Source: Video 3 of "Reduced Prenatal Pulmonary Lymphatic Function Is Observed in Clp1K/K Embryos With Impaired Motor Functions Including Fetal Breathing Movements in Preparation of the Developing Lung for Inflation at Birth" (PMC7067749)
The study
The authors use Clp1 K/K mice, which carry a kinase-dead form of the RNA kinase CLP1. Earlier work reported progressive loss of spinal motor neurons in these embryos from about E16.5. The authors use them to ask what role fetal breathing movements have in preparing the lung for birth.

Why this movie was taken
It is the Clp1 K/K example, paired with a Clp1 K/+ control movie (Movie S2). One E18.5 embryo is filmed by micro-ultrasound (Vevo 3100, MX400 transducer, 30 MHz, 55 frames per second) in the externalised uterus of an isoflurane-anaesthetised mother. Single greyscale panel, no dye or marker; brightness is echo strength. Depth scale at right in mm. No clock is visible; recordings were 2 min long, but the playback speed and the part shown are not stated. The caption notes the pregnant female's respiration. The authors counted a fetal breathing movement when a sudden diaphragm displacement was followed by ribcage expansion. The frames carry no genotype label; identification rests on file number and caption.

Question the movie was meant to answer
Does this embryo make breathing-like movements during the recording, and what other motion is visible?

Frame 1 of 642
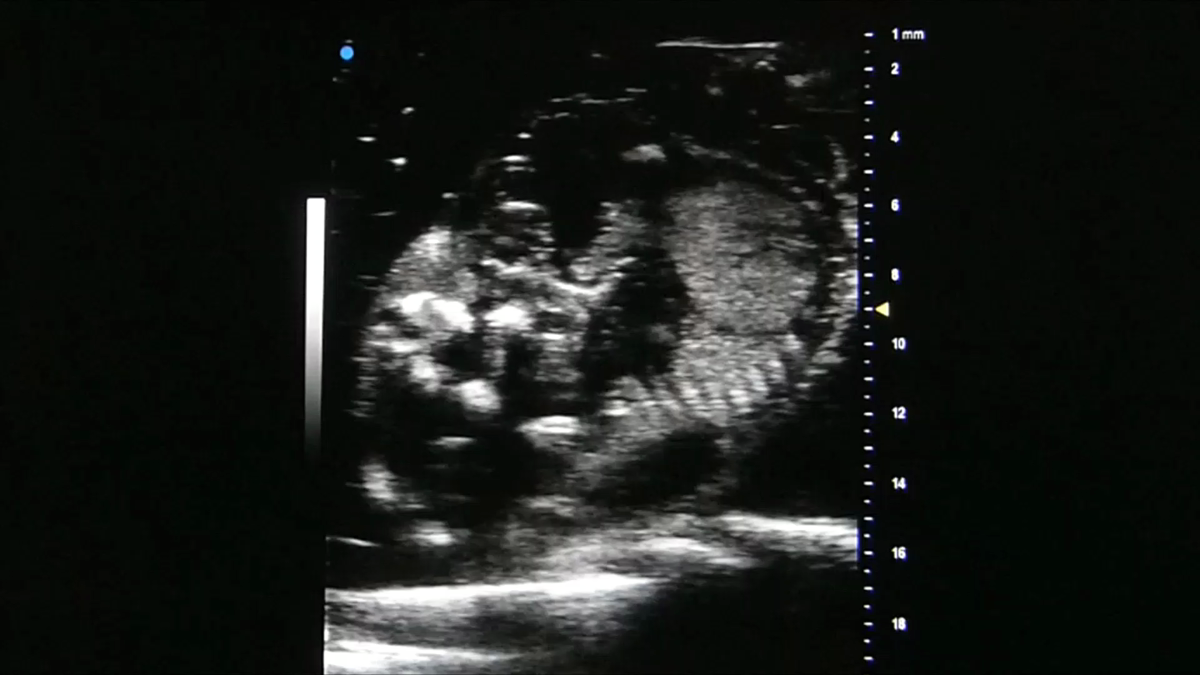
A late-gestation (E18.5) mouse fetus lies in its fluid-filled sac, still getting oxygen from the placenta, with its lungs full of liquid rather than air. Contrast comes from echo strength: mineralising bone reflects strongly, while blood and fluid return little. The head, with its bright skull and facial bones, leads into a trunk where a dark, probably heart-containing region of the chest adjoins a large, evenly speckled organ, most likely liver. The diaphragm should lie near that boundary, though I cannot trace it as a separate sheet. The regularly repeated bright elements along the deeper side of the trunk are probably ribs or vertebral elements.

In normal fetuses, brainstem rhythm generators drive phrenic motor neurons in bursts; the diaphragm pulls toward the abdomen, and the resulting stretch of the liquid-filled lung is thought to aid its maturation. In Clp1 K/K embryos, earlier work found progressive spinal motor neuron loss, so this final link to the muscle may be failing. The test is whether the diaphragm jerks and the ribcage then expands, as distinct from fetal heartbeat or passive rocking by the mother's breathing. This single frame sets the resting anatomy only; it cannot show whether the fetus is breathing, or its genotype.

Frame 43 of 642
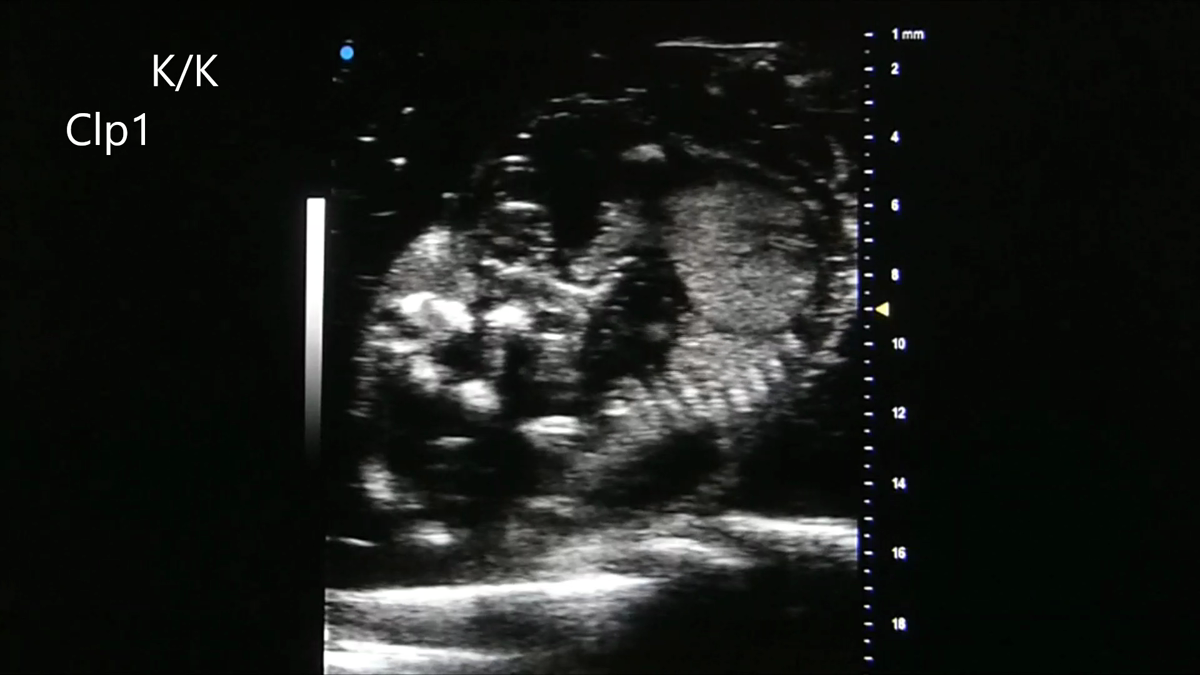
The fetus is moved briefly and then settles back, which fits a passive shove from the mother's breath better than a breath of its own. Between about frames 26 and 31 the tail-ward end of the trunk changes outline, the probable liver looks narrower with a wider dark gap behind it, and the rib-like row and even the facial bones shift slightly. The bright tissue boundary beneath the fetus tilts at the same time, and by frame 36 nearly everything is back in place. Because tissue outside the fetus takes part, the mother's diaphragm is probably displacing the uterus and tilting the fetus through the imaging plane.

A fetal breath should instead start where chest meets liver, followed by ribcage expansion. During the shove that border only tilts slightly with the trunk, and I see no spreading of the ribs. Twice while the trunk is still, near frames 20 and 42, the border is drawn about 0.1 mm toward the head and the small echo in the dark chest region shifts with it. A contracting diaphragm would pull the other way, so these two twitches are probably heartbeats. The absence of breaths fits failing phrenic drive, but normal fetuses also pause between breathing bouts. An on-screen label now identifies this embryo as Clp1 K/K.

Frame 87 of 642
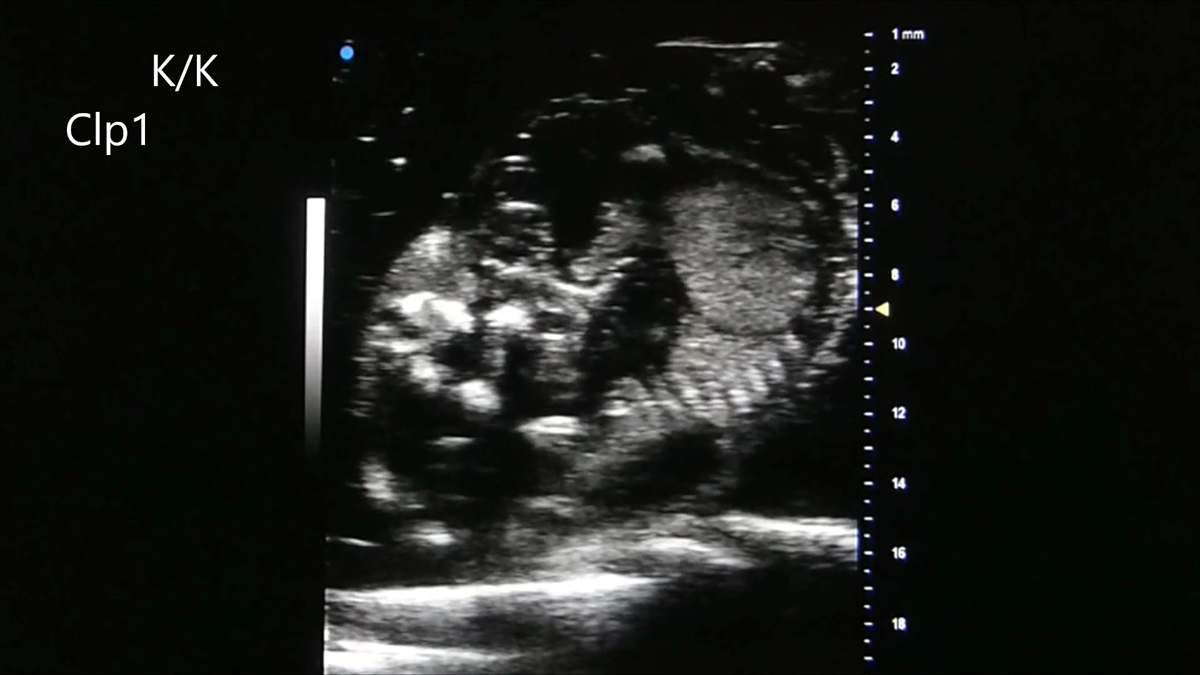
The mother probably breathes again here, and the fetus is carried passively a second time. Between about frames 67 and 73 the tail-ward trunk tilts, the probable liver narrows beside a wider dark gap, the end of the rib-like row is displaced, and the tissue boundary beneath the fetus shifts and blurs. By about frame 80 everything is nearly back, and it rests there to frame 87. This push follows the one near frame 28 by about 42 frames, so the mother may be setting a regular beat.

The ribs do not spread during the push or the rest, so I see no fetal breath. The small echo in the dark chest region and the chest-liver border beside it again twitch about 0.1 mm toward the head, near frames 65 and 87. With those near 20 and 42, these twitches come every 22 frames or so, about twice as often as the maternal pushes. The heart is the likeliest source: the ribs stay still, and the border moves opposite to a diaphragm pull. Isoflurane crosses the placenta and can depress the fetal brainstem rhythm, so missing breaths do not yet separate failed phrenic output from anaesthesia or a normal pause.

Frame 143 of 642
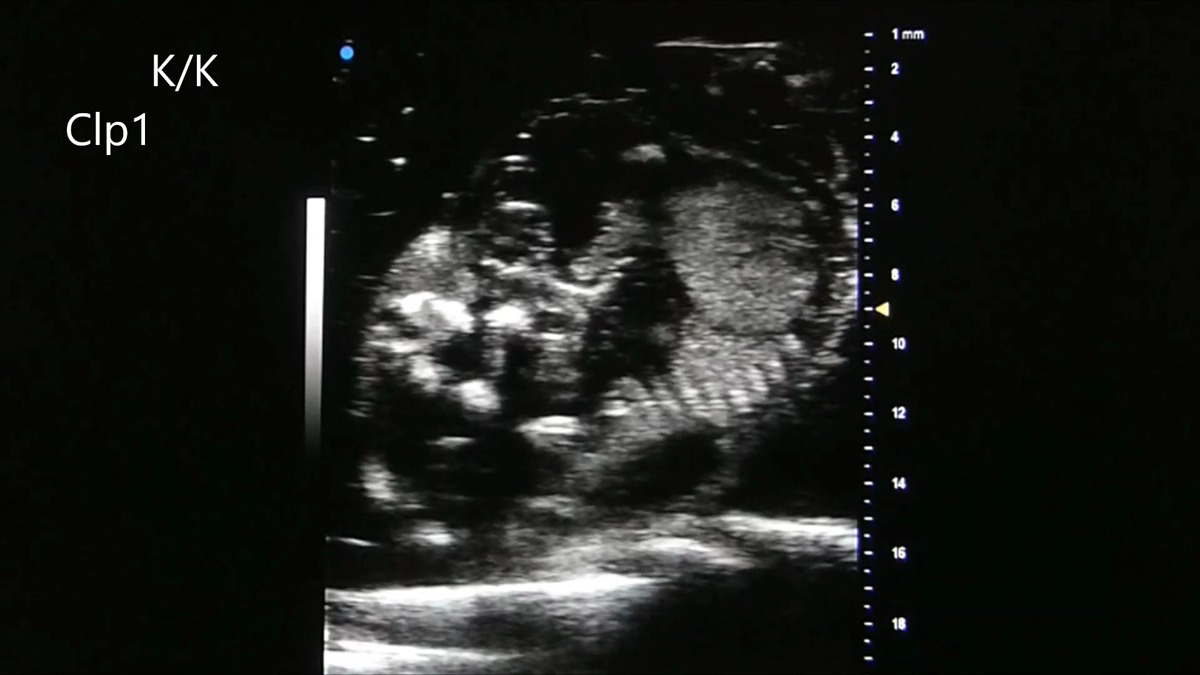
The mother's breathing probably moves the fetus again here, and the repeat strengthens that reading. Around frame 111 the tail-ward end of the trunk shifts, the probable liver narrows beside a wider dark gap, the rib-like row is displaced, and the tissue boundary beneath the fetus shifts and blurs with speed. By frame 117 everything is nearly back, and it stays there through frame 143. This is the same pattern as near frames 28 and 70, again about 42 frames later. A brief shove followed by a long rest suits slow maternal breathing; in other mice, higher isoflurane doses lower breathing frequency (PMC8493718), though unknown playback speed prevents a rate here.

No rib expansion follows the shove, so I see no sign of a diaphragm contraction. The small echo in the dark chest region and the border beside it keep twitching toward the head, near frames 109 and 131, close to the 22-frame spacing seen before. That cadence does not follow the mother's, which supports a beating heart. The absence of visible breaths still cannot distinguish motor neuron loss from a normal or anaesthetic pause.

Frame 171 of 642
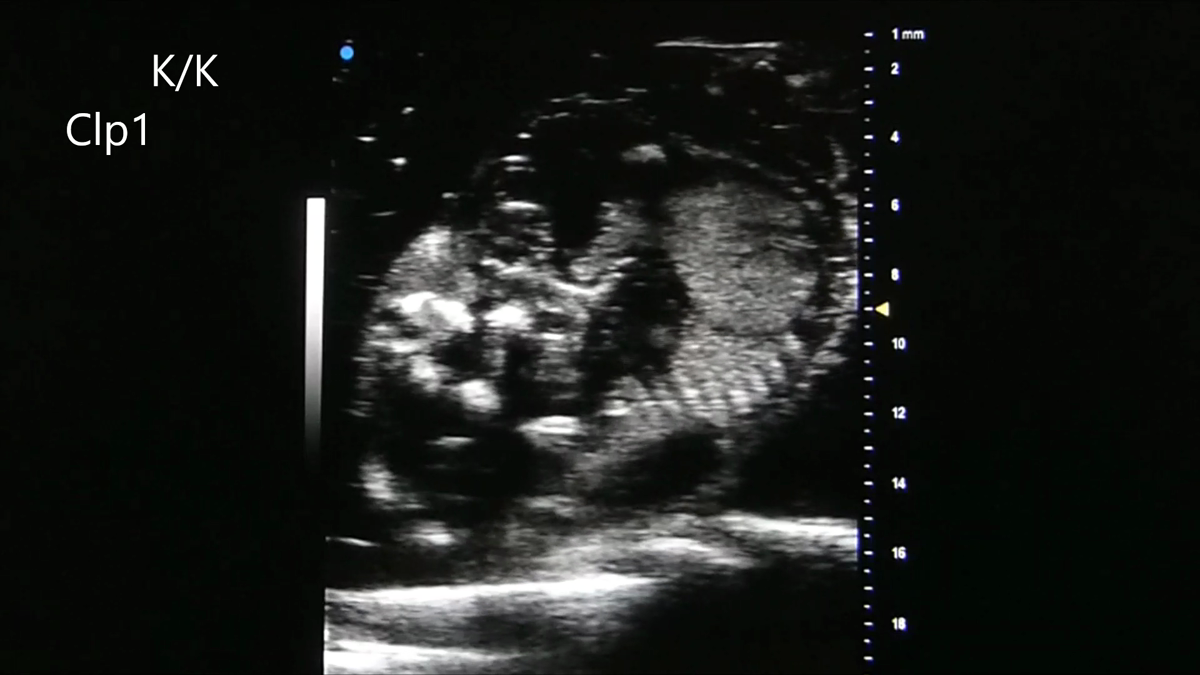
The mother probably takes another breath here, and the fetus is again carried passively. Between frames 148 and 155 the tail-ward end of the trunk tilts, the liver narrows beside a wider dark gap, and the rib-like row tips with it while the tissue outside the fetus shifts too. Recoil is well under way by 157, and by about 165 the fetus is back at rest. The push keeps the roughly 42-frame spacing of the earlier ones near 28, 70 and 111, which points to one regular outside pacemaker.

The rib elements tilt together without spreading, so I see no sign of fetal diaphragm contraction. The small echo in the dark chest region and the border beside it twitch toward the head once here, near frame 161, about 30 frames after the last such twitch instead of 22. A heart that lengthens its interval while the mother's rhythm holds steady would explain this; circulation probably continues while breathing is silent.

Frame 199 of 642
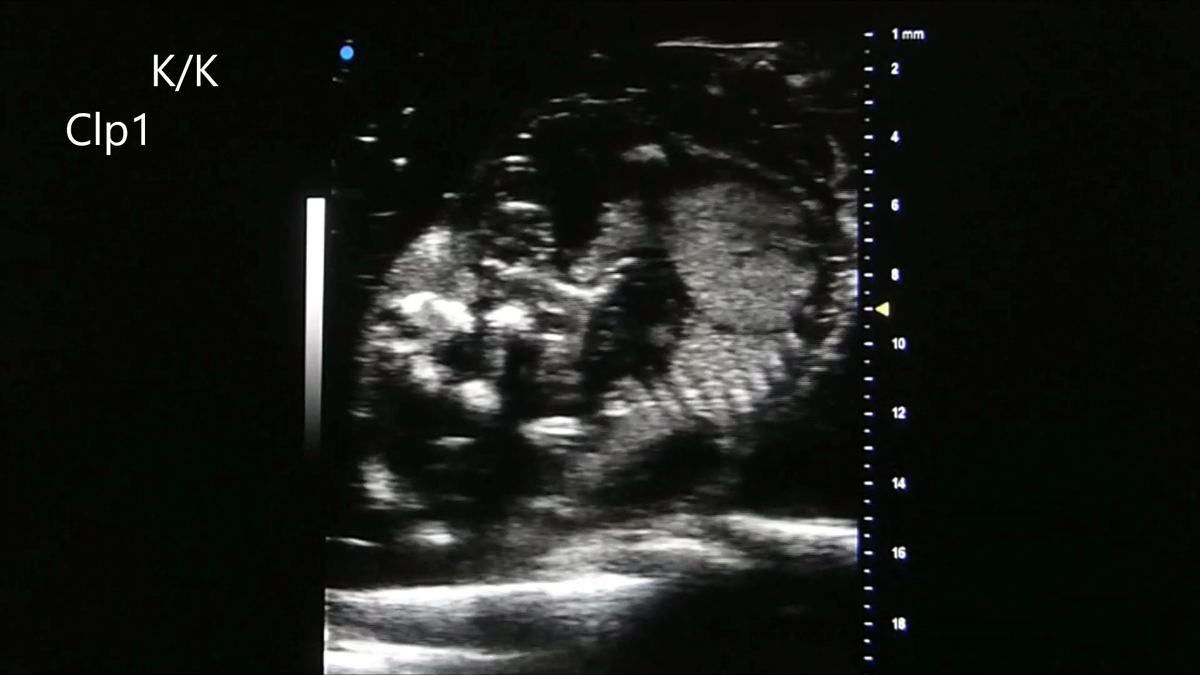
The mother probably breathes again near frame 194, right on the beat that the earlier pushes predicted. The trunk rests through frame 190. Then the tail-ward trunk shifts, the probable liver narrows beside a wider dark gap, and the ends of the rib-like row are displaced together while the tissue beneath the fetus tilts. By frame 199 much of this has reversed, though the liver and gap have not fully settled. Pushes near 28, 70, 111, 153 and 195 are now about 42 frames apart, so a regular maternal rhythm is better supported.

The tail-ward end moves most, while the facial bones are jolted by less than 0.1 mm; a fetal diaphragm contraction should instead begin at the chest-liver border, and the ribs show no separate expansion. Near frame 188, with the trunk still, the small chest echo and that border twitch toward the head by about 0.1 mm, which fits a heartbeat independent of the mother's breathing. I still see no fetal breath.

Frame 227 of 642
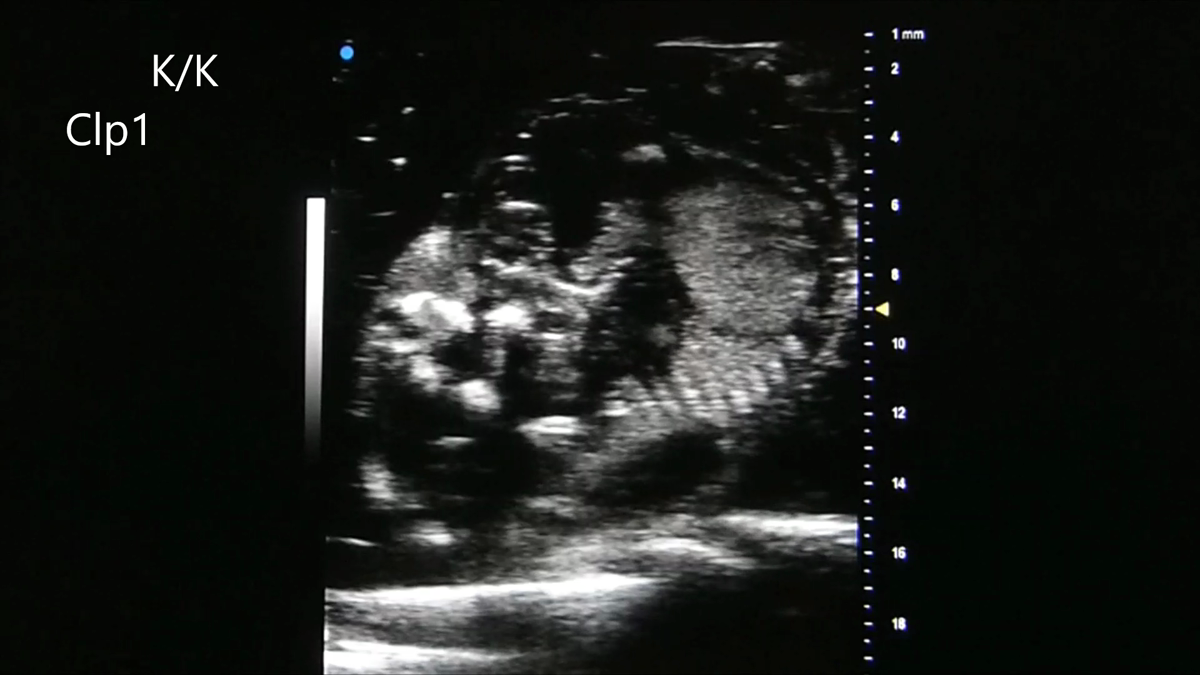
The fetus finishes recoiling from the mother's last breath and then rests, with no breath of its own visible. The dark gap at the tail-ward edge of the liver and the tilted ends of the rib-like row are back in their resting positions by about frame 204 to 208. They hold there through frame 227, as does the tissue beneath the fetus. This quiet fits the pause between maternal breaths; if the roughly 42-frame rhythm holds, the next push is due near frame 235.

These pauses are the cleanest windows for seeing a fetal breath, because nothing else moves the trunk. The ribs do not spread, and the chest-liver border moves only once, near frame 207, when it and the small chest echo twitch about 0.1 mm toward the head. A diaphragm pull would go toward the abdomen, so this is more likely a heartbeat, coming about 20 frames after the last. No further beat follows by 227. Any phrenic output therefore produces no visible diaphragm pull, though one short rest cannot separate motor neuron loss from a normal or anaesthetic pause.

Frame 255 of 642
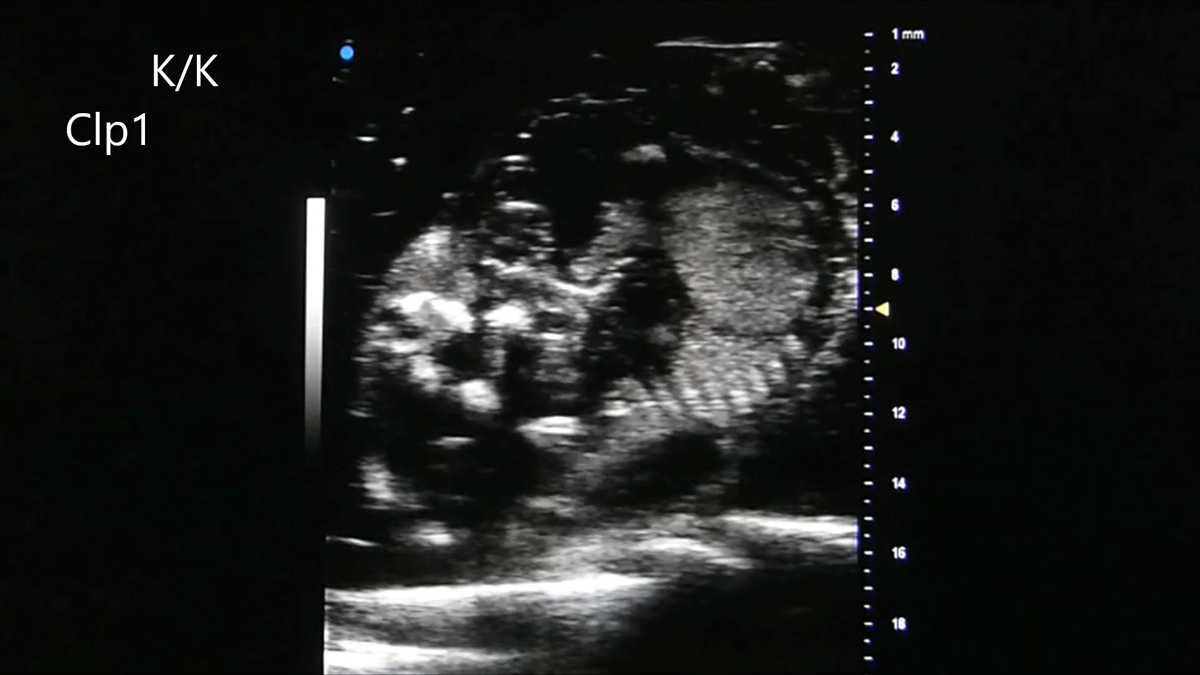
The mother's breath probably displaces the fetus again, and it arrives on the predicted beat. The fetus is at rest at frame 232. At frame 236 the tail-ward trunk is displaced, the probable liver narrows beside a wider dark gap, the rib-like elements tilt together, and the tissue boundary beneath the fetus shifts and blurs. Most of this has reversed by frame 241, and the fetus is still from about 246 to 255. Pushes near 28, 70, 111, 153, 195 and 237 form a steady series about 42 frames apart. Fetal breathing is usually episodic (PMC3872295), so this regularity, with movement outside the fetus, points to the mother as the pacemaker.

The chest-liver border only tilts with the trunk during the push, and no separate rib expansion follows it or occurs in the rest afterwards, so I still see no fetal diaphragm contraction. The small chest echo dims during the push, then brightens and twitches toward the head with the border around frames 241 to 245. The recoil overlaps this, but the twitch has the shape and size of the earlier ones at rest, so it is probably another heartbeat, about 34 frames after the last. The mother has not changed pace, so the fetal interval seems to be lengthening on its own.

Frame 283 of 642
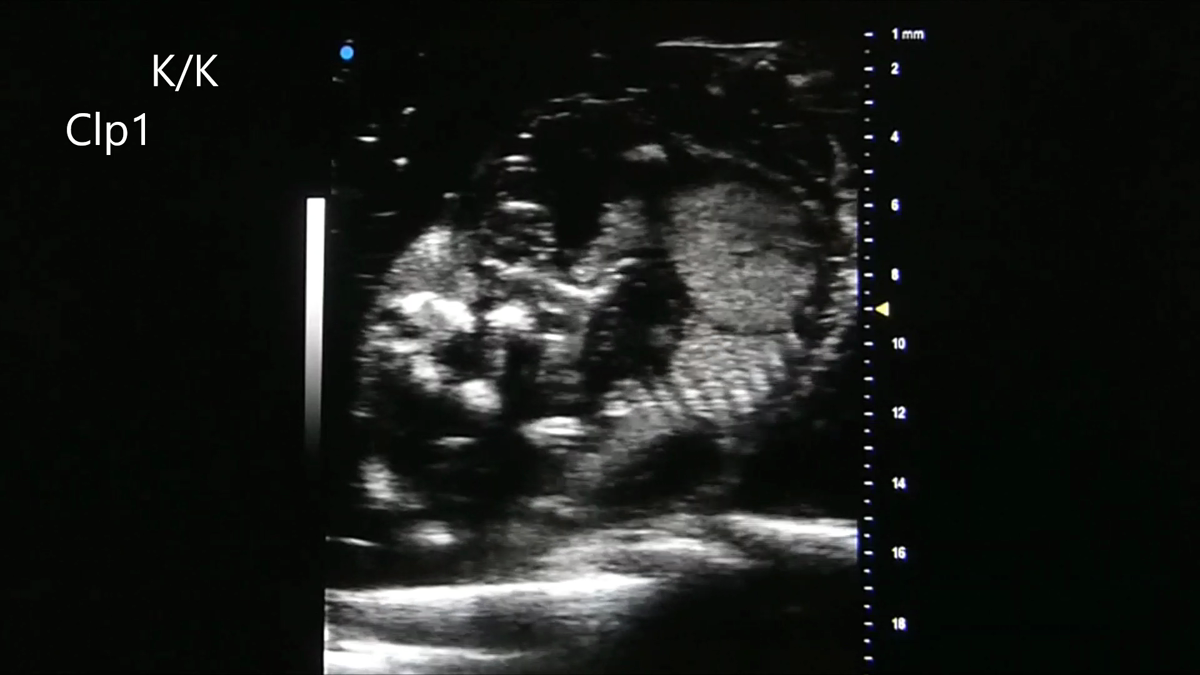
The mother probably takes another breath near frame 278, again on the beat, about 42 frames after the push near 237. The trunk lies still from 255 through about 274. Then its tail-ward end is carried quickly enough to blur, together with the tissue boundary beneath it, while the facial bones are jolted by only about 0.1 mm. At frame 283 the dark gap behind the probable liver is still wider than at rest and the liver's internal echoes are changed, so the trunk has not yet settled.

The chest-liver border tilts with the trunk and the rib-like elements shift without spreading, so I see no fetal breath in the rest or the push. The silence remains compatible with failed phrenic output, but does not prove it. Near frame 274, just before the push, the small chest echo and the border beside it twitch slightly toward the head. This is probably one heartbeat, about 32 frames after the last, so the fetal heart still beats at longer intervals than the 22 frames seen at first.

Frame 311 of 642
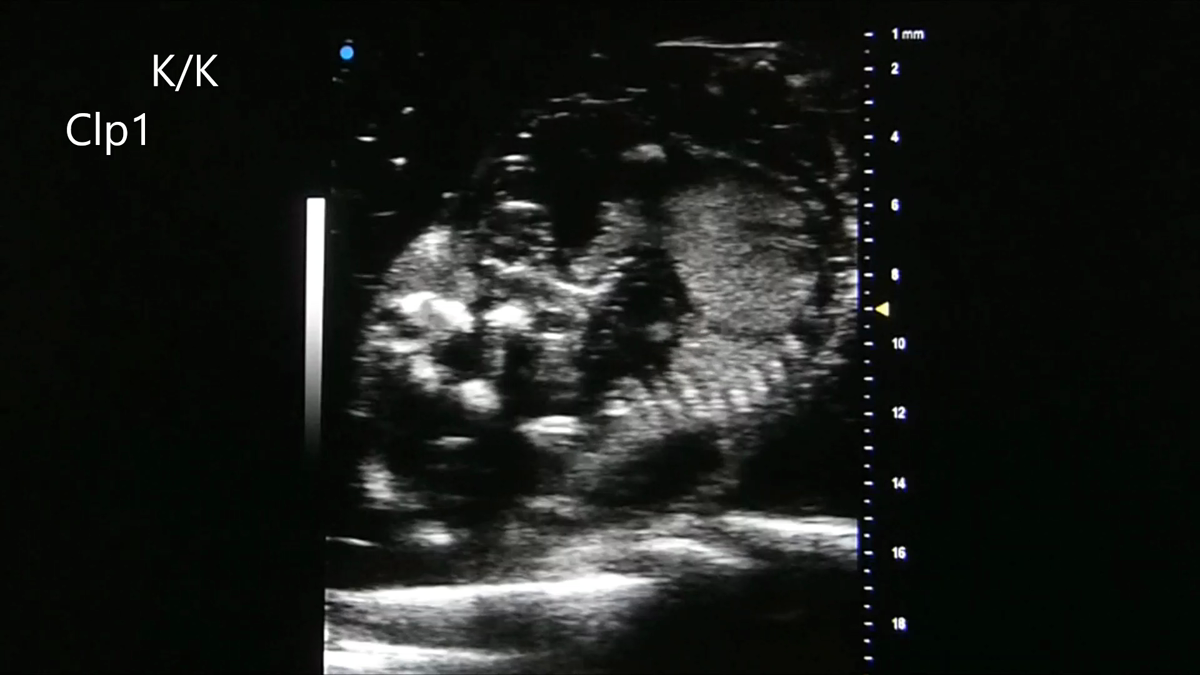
The fetus is passively recoiling from the mother's last breath and then resting, with no breath of its own visible. Its tail-ward trunk is largely back by about frame 288, when the dark gap behind the probable liver has narrowed and the rib-like row has regained its resting spacing. From about 292 to 311 the ribs and the tissue beneath the fetus stay still, as expected in a pause between maternal breaths. If the roughly 42-frame rhythm holds, the next push is due near frame 320.

In this clean window, a phrenic burst strong enough to shorten the diaphragm should shift the chest-liver border toward the abdomen and lift the ribs, and neither happens. Instead, around frames 307 to 311, the border and the small chest echo are drawn about 0.1 mm toward the head as the echo tightens into a brighter knot. That is the clearest view so far of what is probably a contracting heart, about 35 frames after its last beat. Several rests have now shown no breath, which fits weak or absent motor drive, but they may all fall within one anaesthetic or normal pause.

